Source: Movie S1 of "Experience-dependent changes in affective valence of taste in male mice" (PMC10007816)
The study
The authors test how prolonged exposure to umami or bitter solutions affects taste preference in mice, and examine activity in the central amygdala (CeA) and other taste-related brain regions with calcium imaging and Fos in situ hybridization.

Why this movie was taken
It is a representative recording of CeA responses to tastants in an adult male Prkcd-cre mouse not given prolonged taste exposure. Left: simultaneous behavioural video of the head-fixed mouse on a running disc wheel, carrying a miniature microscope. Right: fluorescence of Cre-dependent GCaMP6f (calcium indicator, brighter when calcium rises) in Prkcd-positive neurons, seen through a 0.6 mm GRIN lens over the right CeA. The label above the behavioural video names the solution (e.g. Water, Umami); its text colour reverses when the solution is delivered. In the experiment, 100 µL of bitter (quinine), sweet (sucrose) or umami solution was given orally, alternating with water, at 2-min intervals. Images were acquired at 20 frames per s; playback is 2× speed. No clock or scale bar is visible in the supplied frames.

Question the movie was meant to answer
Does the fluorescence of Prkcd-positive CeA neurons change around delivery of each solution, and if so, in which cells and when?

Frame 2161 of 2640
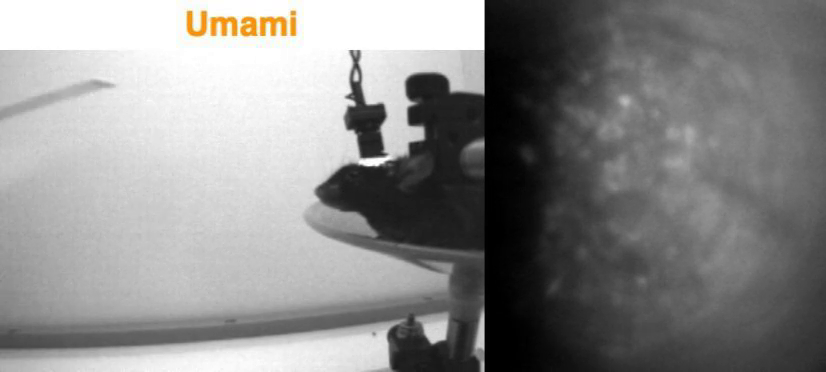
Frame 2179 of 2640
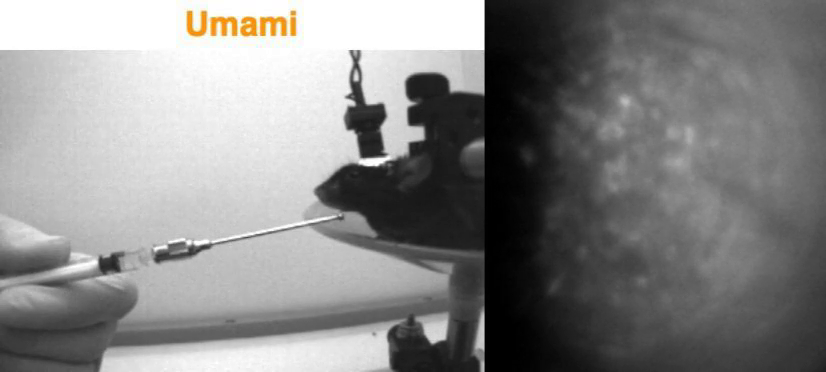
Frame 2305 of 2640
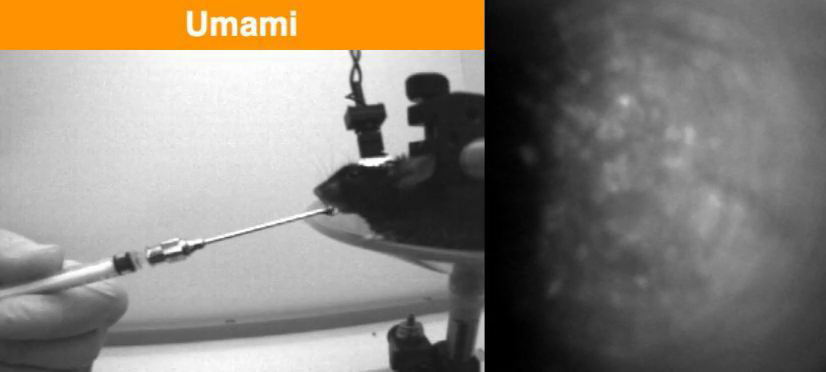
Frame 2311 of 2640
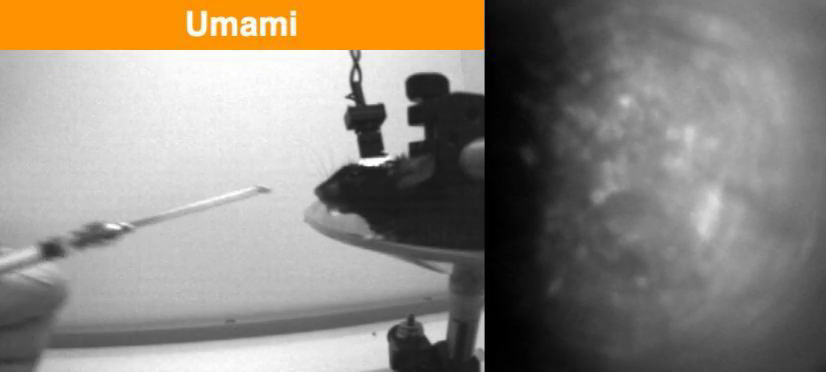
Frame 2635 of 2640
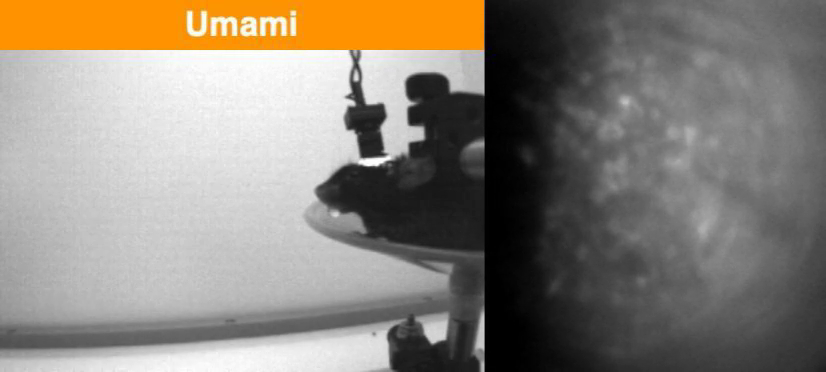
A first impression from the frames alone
Field-wide surge starts as the umami needle leaves and peaks over a second later. Frames: the field steps up by about 20% within six frames as the needle withdraws. It peaks near 40% above rest around 2336-2340, halves quickly, and returns more weakly near 2446. The brightest soma and isolated edge cell gain nothing beyond the haze, so a lamp change or gross defocus fits poorly. Knowledge: umami is appetitive to mice, while Prkcd CeA neurons are often linked to aversion, so the largest response following umami is not the simple expectation. Inference: a synchronous volley in many processes and out-of-focus cells, driven by end of contact, swallowing, arousal or umami. The file shows umami last, so order could also matter.

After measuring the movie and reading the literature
Umami burst in some cells at needle exit
In one umami trial of one mouse, a subset of amygdala cells brightened sharply as the needle left the mouth and more strongly about 25 video frames later, probably part of the umami response the paper plots, though the needle's exit may help set the timing.

Do amygdala neurons linked to bitterness and aversion erupt when an umami needle leaves the mouth? What cannot be tested comes first: there is one Prkcd umami trial, no dry needle, no GFP animal, and umami is last in every cycle. Cause is therefore inferred.

The brightening is real. The panel rises from 82.0 ± 0.4 to 100.6 at frame 2311, dips, and peaks at 114.7 (+40%) at 2336, returning weakly at 2446. The image shifts about 0.1 px and barely saturates.

It is not the whole population. With surrounding light subtracted at the peak, 5 of 63 resting bright spots gain clearly; the brightest soma and edge cell gain nothing. Choosing spots by response in any trial, 23 of 66 respond at some time after umami, fewer than the 35 after bitter. The panel-wide look is therefore largely diffuse light, probably scattered and out of focus (inference).

Nor is the group exclusive. Thirteen of 23 spots are umami-only, but 8 also answer bitter, and the small soma fires moderately in the other trials. Dim versions of the pattern occur with no needle or umami. 'Umami-biased in this recording' is as far as the counts go.

Needle exit deserves more weight than I first gave it. Three of four Prkcd trials show an unusually large step near exit; combined p is 0.03 over whole trials but 0.08 within the feeding period. Against a common exit signal, sweet has no step, bitter recruits different cells, and the umami step resembles later needle-free increments more than it resembles water exit. The Sst movie shows no locking. Face movement does not generally predict the pattern outside needle periods, although one movement precedes the main peak and swallowing cannot be seen.

The simplest account remains the umami response the paper reports: 18.8% of Prkcd cells, with a mean peaking near 5 s and responders over three trials. Here the peak is 95 frames after the label, 4.75 s if file frames are 20 Hz frames, which I could not verify. The authors already remark that these 'aversive' cells answer an attractive taste, while their Fos counts in naive mice do not show it.

What is left as new is the alignment to needle exit. Replotting the existing three trials from four mice around withdrawal would decide it; dry-needle and GFP trials would test cause. I give the release-timed reading 15%.

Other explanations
1. Needle exit as the main cause, about 22%; it could also time a taste response. For: unusual steps near exit in 3 of 4 Prkcd trials; water and umami exit-step maps correlate 0.41. Against: no sweet step; bitter exit recruits a different pattern (r -0.15 to umami); the umami exit step resembles the needle-free increments at 451-456 (0.67), 2326-2336 (0.61) and 2441-2446 (0.51) more than water exit; Sst shows none.
2. Swallowing, face movement or arousal alone, about 13%. For: movement at 2331 precedes the main peak, slight movement near 2446. Against: umami-map score is uncorrelated with face motion outside needle periods, r about 0 (-0.09 to -0.14 excluding umami), although the window detects larger needle-free movement (up to 15 at 990-1190). No positive case of a movement-linked ensemble was found, and swallowing and pupil are not visible, so arousal is not excluded.
3. Motion, focus or lamp artefact, about 3%: 0.1 px shift and cell-specific gain speak against it.
4. Last-position effect: not separable, as umami ends every cycle after water (Fig. 2A).
5. Neuropil rather than cells: possible for the patch and margin; untested.

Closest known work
PMC10007816 (source; opened in part): nearest. Same cells, tastant and average time course. Left as new: only the alignment to needle exit, in one trial.
PMC11033178 (opened in part): rat central amygdala during drinking, activity examined at approach, lick and port exit; no Prkcd identity or umami.
PMC11723578 (opened in part): mouse central amygdala calcium imaging, valence and salience of food and shock; no umami.
PMC13616905 (opened in part): head-fixed two-photon imaging of medial central amygdala with sucrose, quinine and face tracking; cites earlier work that PKC-delta cells respond during eating; other cell classes.
PMC13005817 (abstract only): Fos after intra-oral quinine, sucrose, water; no timing, no umami.

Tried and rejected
Image motion and saturation: rejected. Whole population: rejected; the same local measure finds a bitter cell at +66. My earlier statement of no umami-bitter overlap: withdrawn, since it used only cells bright at rest at one moment; response-selected spots give 8 of 23 overlapping (2 of 10 at threshold 16). My earlier 'weak' verdict on withdrawal: softened after the step test. Sst repeat: absent. Face movement as general driver: not supported, not excluded. Hand-placed 'edge cell' and 'brightest soma' in checks were on other spots; a check replaces them.

